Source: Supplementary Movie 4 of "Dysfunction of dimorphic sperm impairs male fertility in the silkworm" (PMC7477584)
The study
Silkworm males make two kinds of sperm, eupyrene (with a nucleus) and apyrene (without one). The authors disrupt the genes BmSxl or BmPnldc1 with CRISPR/Cas9 and examine sperm in the male and female reproductive tracts and male fertility. BmPnldc1 encodes an enzyme that trims the 3' ends of piRNA precursors.

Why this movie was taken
It shows sperm from the bursa copulatrix, the female organ that receives the spermatophore at mating, of a female mated with a ∆BmPnldc1 male. Companion movies show the same organ after mating with wild-type or ∆BmSxl males, and the spermatheca. Single panel, greyscale, apparently transmitted light; no fluorescent marker is mentioned, so no colour tells the sperm types apart. Mating in the related dissections lasted 4 h. No clock is printed and the frame interval is not stated. Scale bar 100 µm.

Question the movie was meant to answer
What sperm are present in the bursa copulatrix after mating with a ∆BmPnldc1 male, and how, if at all, do they move?

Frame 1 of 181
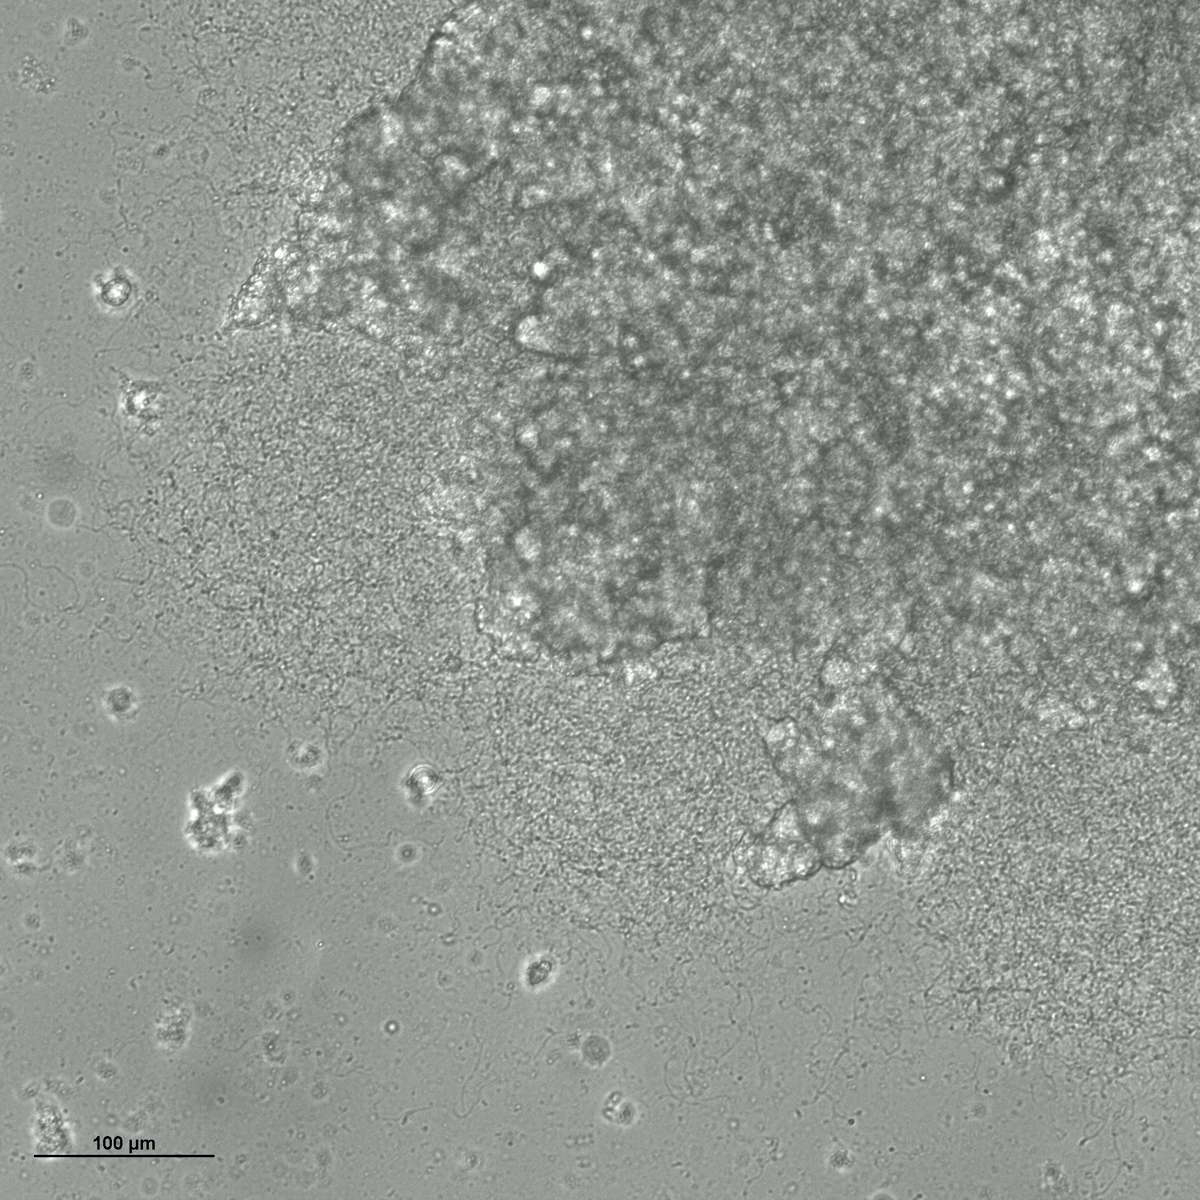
The material is the contents of a mated female's bursa copulatrix, where the male's spermatophore delivers two kinds of sperm in seminal fluid. From other work on silkworms, eupyrene sperm carry the nucleus that fertilises the egg and arrive largely in bundles, while the anucleate apyrene sperm arrive already separated [PMC8970482]. In the spermatophore, a protease from the male glands (initiatorin) makes apyrene sperm motile and helps eupyrene bundles fall apart [PMC10926456]; vigorous apyrene beating is thought to stir the contents and help eupyrene sperm on toward the spermatheca. Here the father lacks BmPnldc1, so piRNA trimming should fail in his germ line. Later papers report that this loss damages eupyrene sperm and keeps their bundles from leaving the testis, while apyrene sperm are spared [PMC8970482, PMC10926456].

The male has evidently delivered abundant material: dense, lobed clumps, probably coagulated seminal contents with packed sperm, sit in a broad felt of fine, tangled threads that thins to single wavy filaments at its edge. These threads are probably loose sperm, and they look like one kind only. After mating with a wild-type or ∆BmSxl male, the same organ also shows many long, smoothly curved, darker filaments, alone or in sheaves; since ∆BmSxl males make few apyrene sperm, those are probably eupyrene. None stands out here, so the threads are probably apyrene, although clumps could hide others and only a nuclear stain would prove it. One still frame cannot show whether they beat.

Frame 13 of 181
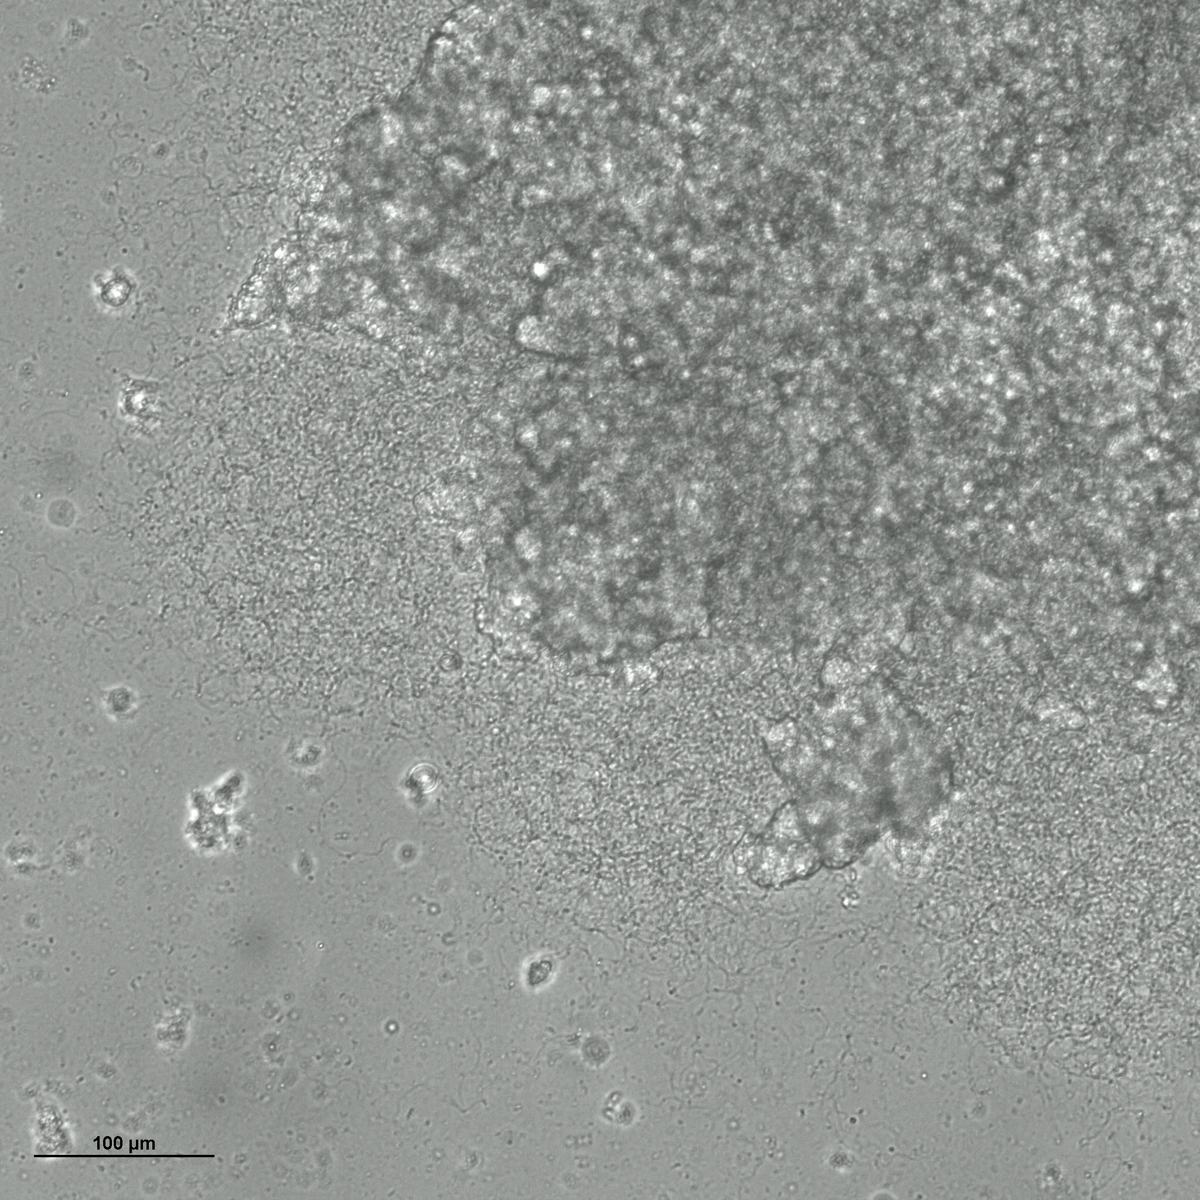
The loose sperm are alive and beating. Within the felt and along its fringe, the threads take up new curves and positions, while the rounded bodies and the outlines of the dense clumps stay in place. Bulk flow would carry that debris along too, and thermal jostling would hardly rearrange filaments this long, so the bending is probably driven by dynein motors in the flagella. This supports the earlier reading of the threads as sperm. Not every filament is equally active: one at the fringe, in the fluid beside the felt, keeps nearly the same course.

The felt's margin does not visibly advance, so the beating reshuffles sperm locally without spreading the population outward over this interval. Loss of BmPnldc1 therefore has not abolished motility in all the transferred sperm. The swimmers are probably apyrene, the type known to be activated in the spermatophore, but nothing here shows whether they lack nuclei.

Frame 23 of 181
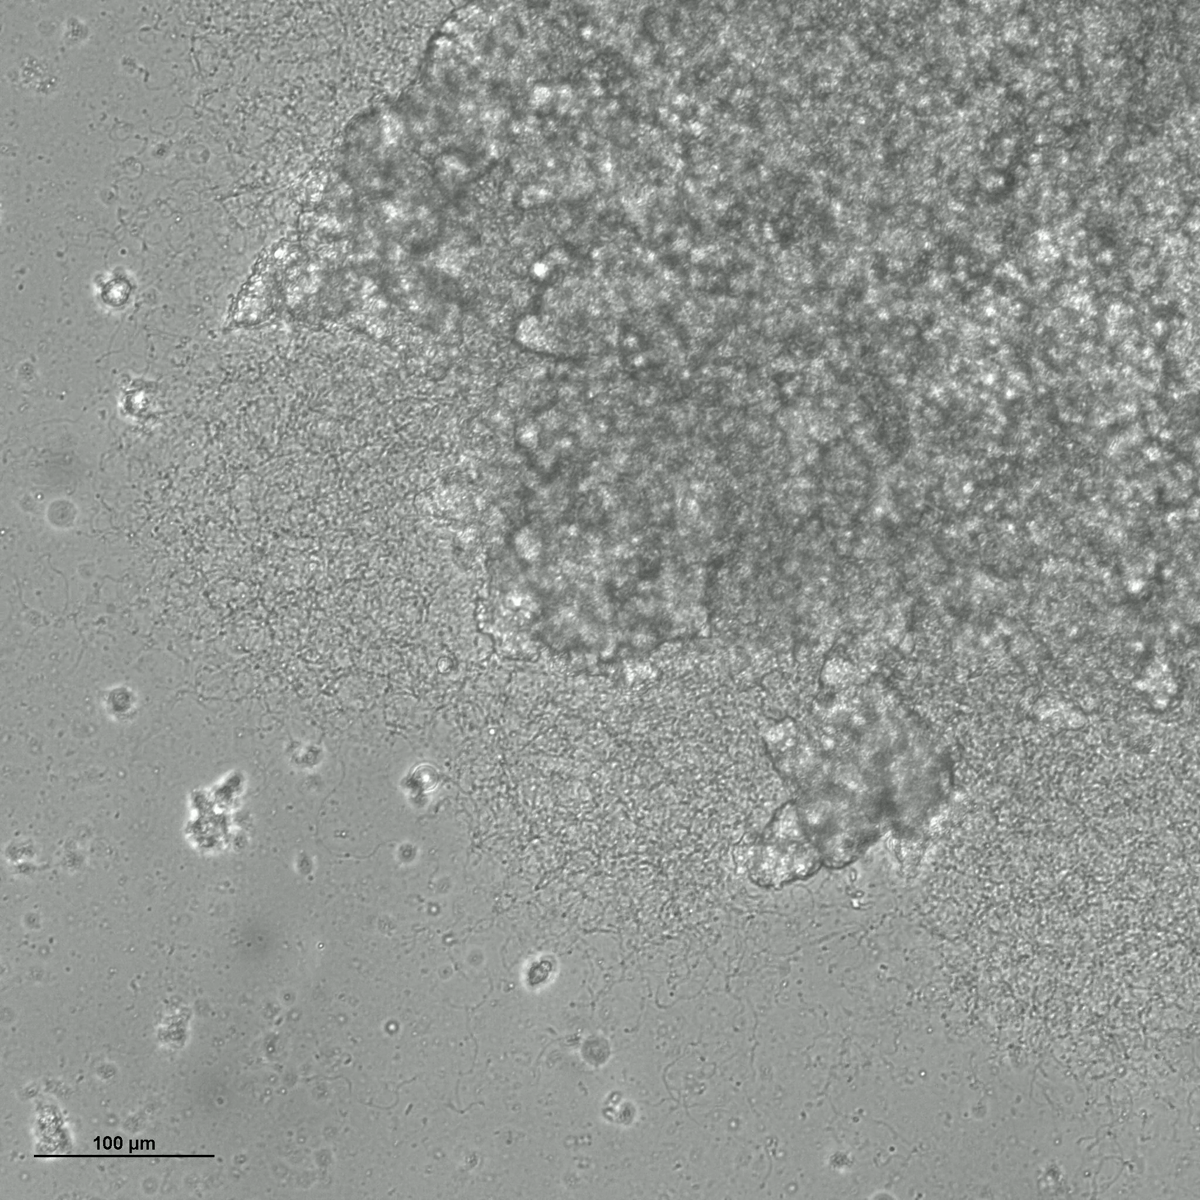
The loose sperm keep beating where they are, and the population still gains no ground. Beside the rounded body at the fringe, wavy filaments now lie in fluid that was clear before, while threads deeper in the felt have rearranged. The body itself and the dense clumps hold position, so the flagella are still the likely source of movement, rather than flow. Entanglement with neighbours, or attachment to the glass, may keep their bending from becoming net travel.

The fringe filament described earlier as nearly still has shifted its bend slightly along its length while the rest keeps its course. It may be beating weakly, or being nudged by active neighbours, so I would not call it dead.

The clumps keep their outlines and visibly shed no sperm or bundles. Motility therefore persists after BmPnldc1 loss. The thin, wavy form of the moving threads fits apyrene sperm: in the bursa after a wild-type mating similar threads also writhe in place, while the long, smooth filaments move less, and after a ∆BmSxl mating the long filaments lie almost still. Whether the beating is as fast as in wild type cannot be said, because neither movie states its frame interval.

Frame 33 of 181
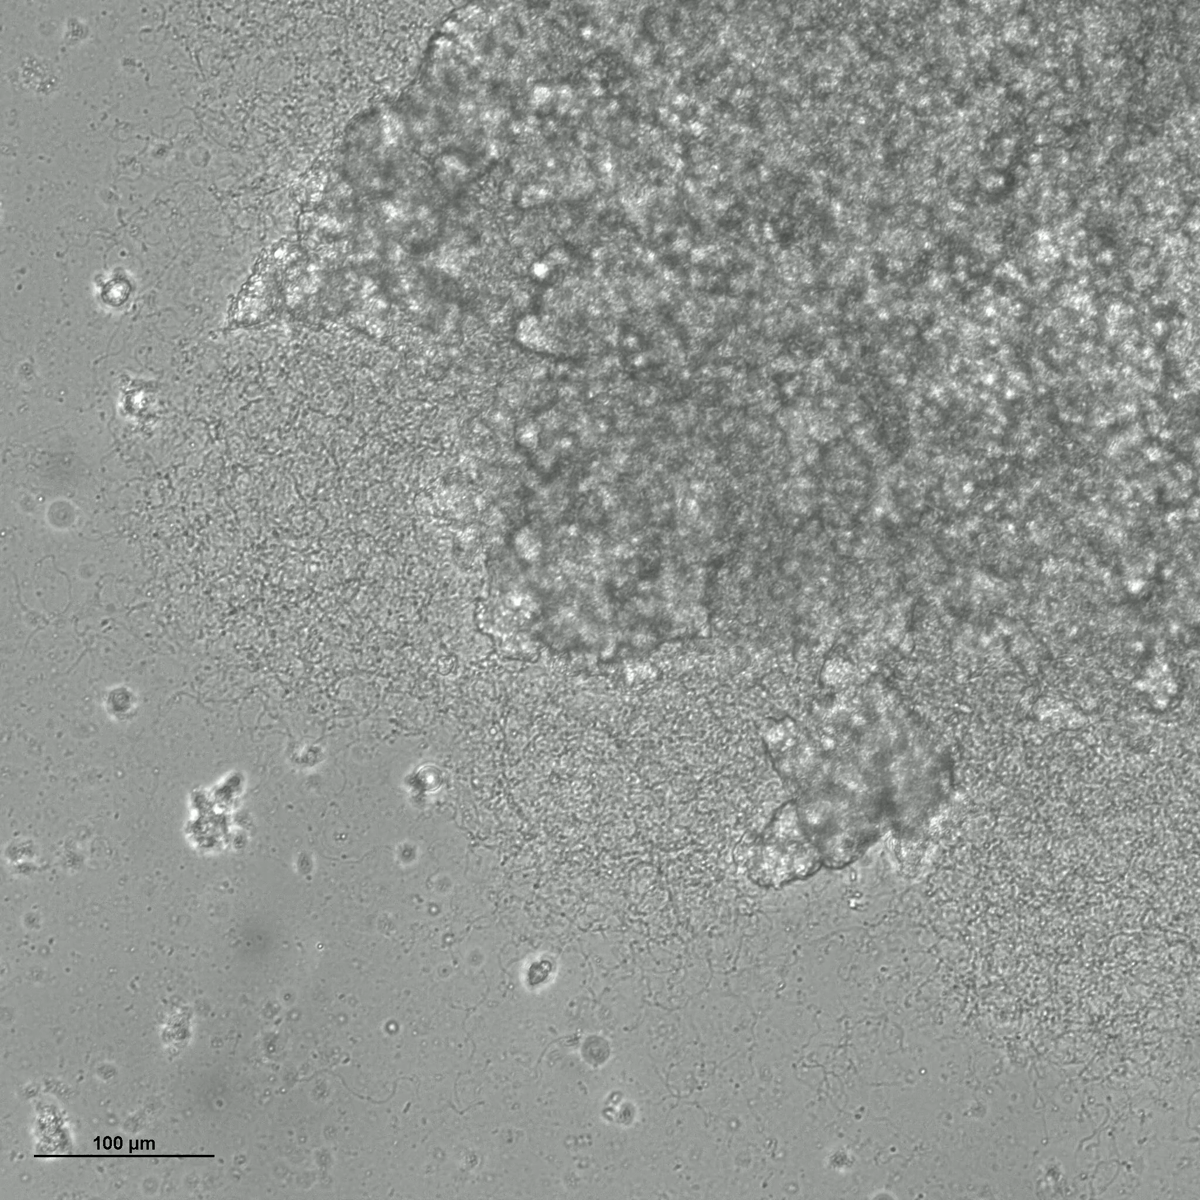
The flagella keep beating, and they now seem to be pushing on their surroundings. The rounded body at the fringe, which held still before, has shifted a few micrometres toward the felt and changed its outline slightly, while the smaller body just beyond it stays put. Bulk flow or stage drift should have moved both, so the likeliest cause is sperm tugging or knocking the one they touch, though a slight roll of the body could contribute. This is local mixing on a small scale, and is not evidence of the stirring proposed for apyrene sperm in the intact spermatophore.

The wavy filaments that had lain in the fluid below that body are no longer there, so they probably swung back into the felt or out of focus; their earlier appearance was not a lasting advance. The weakly active fringe filament has again changed its bend without travelling. The felt's margin and the clumps are otherwise unchanged, so motility persists without visible dispersal or bundle release.

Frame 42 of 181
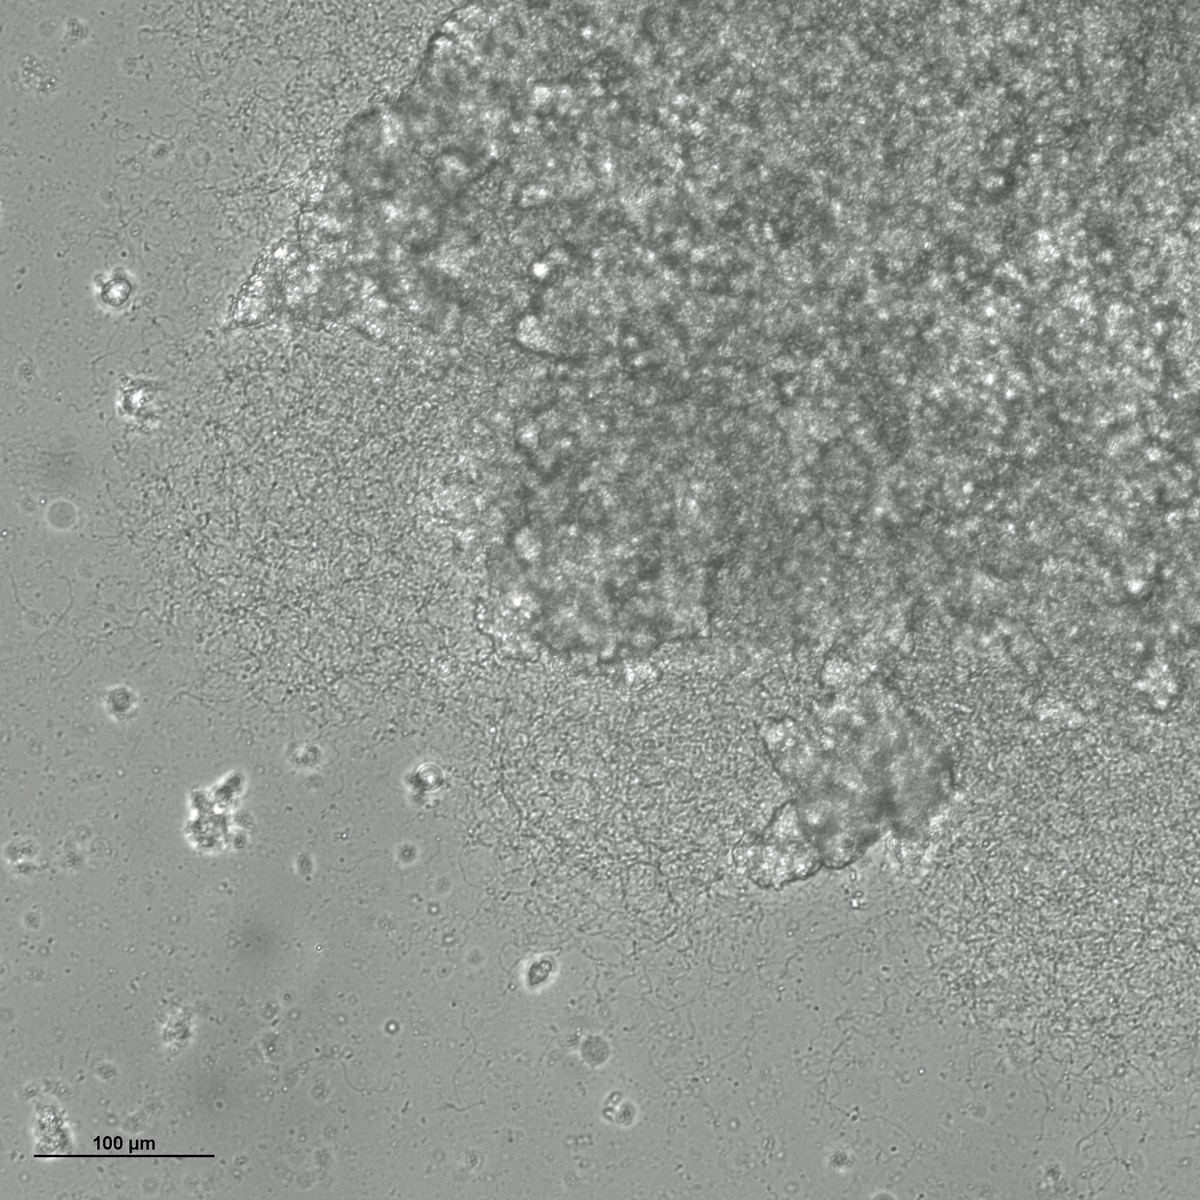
The flagella go on bending in place, so the motile sperm must still have ATP for their dynein motors. In silkworm spermatophores, initiatorin is known to start a reaction chain that frees arginine, whose breakdown supplies 2-oxoglutarate for sperm respiration [PMC10926456]. These sperm may be running on that fuel or on stored ATP; the movie cannot tell.

Threads in the felt beside the rounded body have rearranged again. In the fluid near the smaller body, a long filament now follows a different arc, and at the felt margin another bows outward in a loop. Such smooth, large curves fit active bending, though a passive thread pulled by its neighbours could look similar.

The rounded body has kept roughly the place it shifted to earlier. That fits a brief local push or tug better than steady drift. The margin has not advanced, and the clumps keep their outlines with no bundle visibly released, so the beating still produces no visible dispersal.

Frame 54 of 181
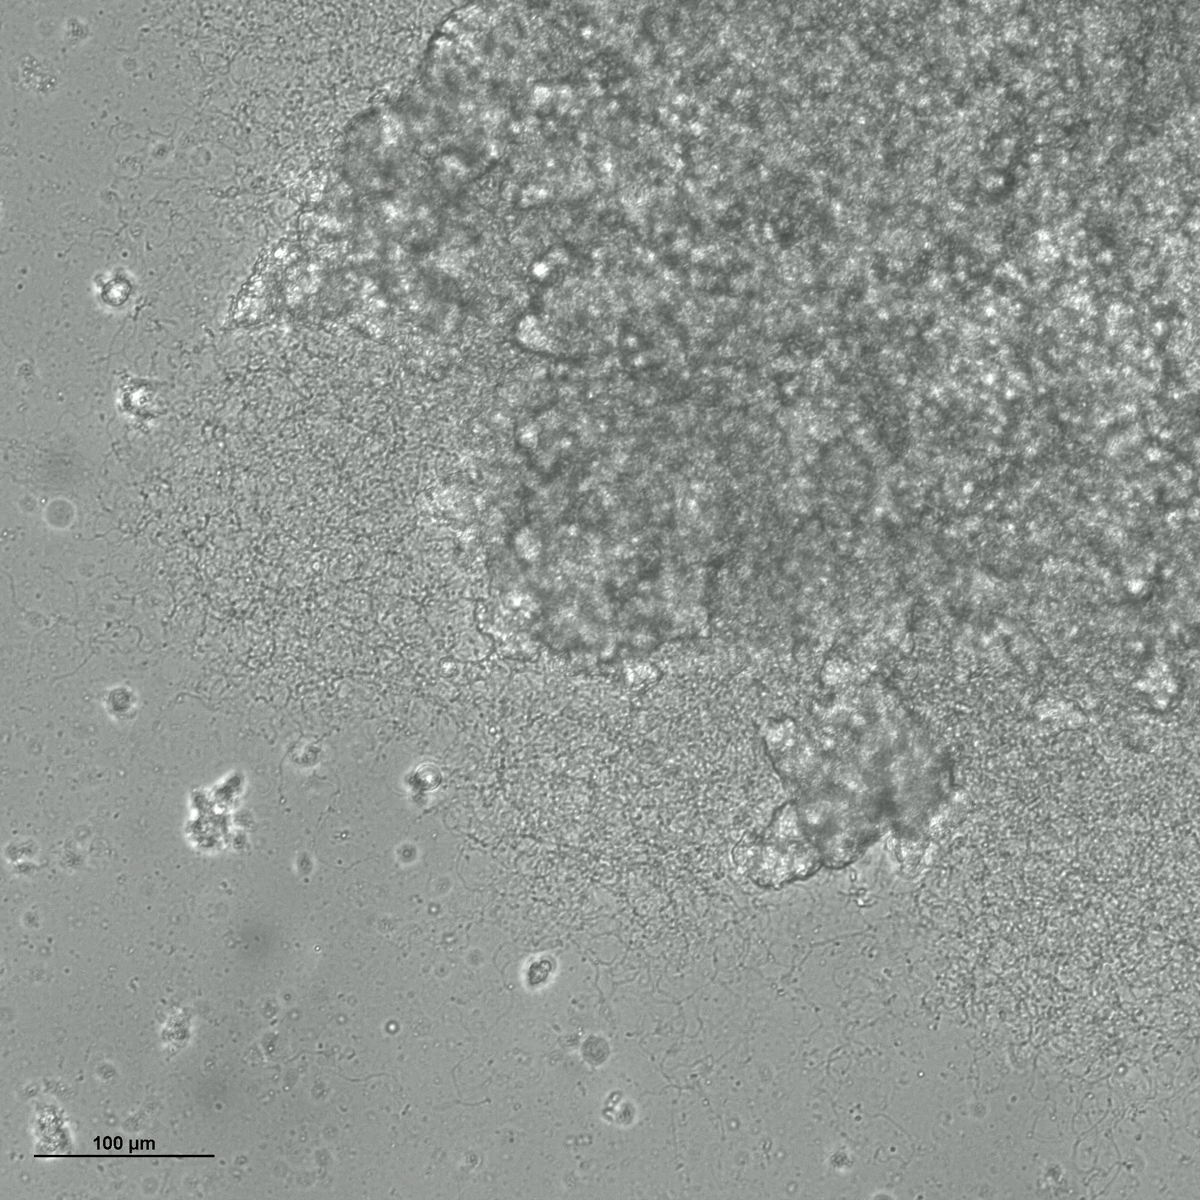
The sperm continue to bend in place, so the axonemes of at least some of those made by this BmPnldc1-mutant male work well enough to reshape the flagella. If the gene is fully disrupted, building that motile machinery does not strictly require the trimming enzyme, at least in whichever sperm type is moving here.

The thread that bowed out at the felt margin is still there, held in the felt at both ends while its curve changes gradually. A flagellum caught at its ends can bend without travelling, which is one way the felt could stay in place. Beneath the rounded body, another thread reaches slantwise from the felt into the fluid. In the fluid near the smaller body, the long filament has changed course again. These rearrangements go in different directions, which fits flagella beating independently better than a shared current, though some threads may be dragged by neighbours.

The rounded body has barely moved, so its earlier shift still looks like an isolated nudge. Neither the felt's margin nor the clumps show lasting spread or bundle release.

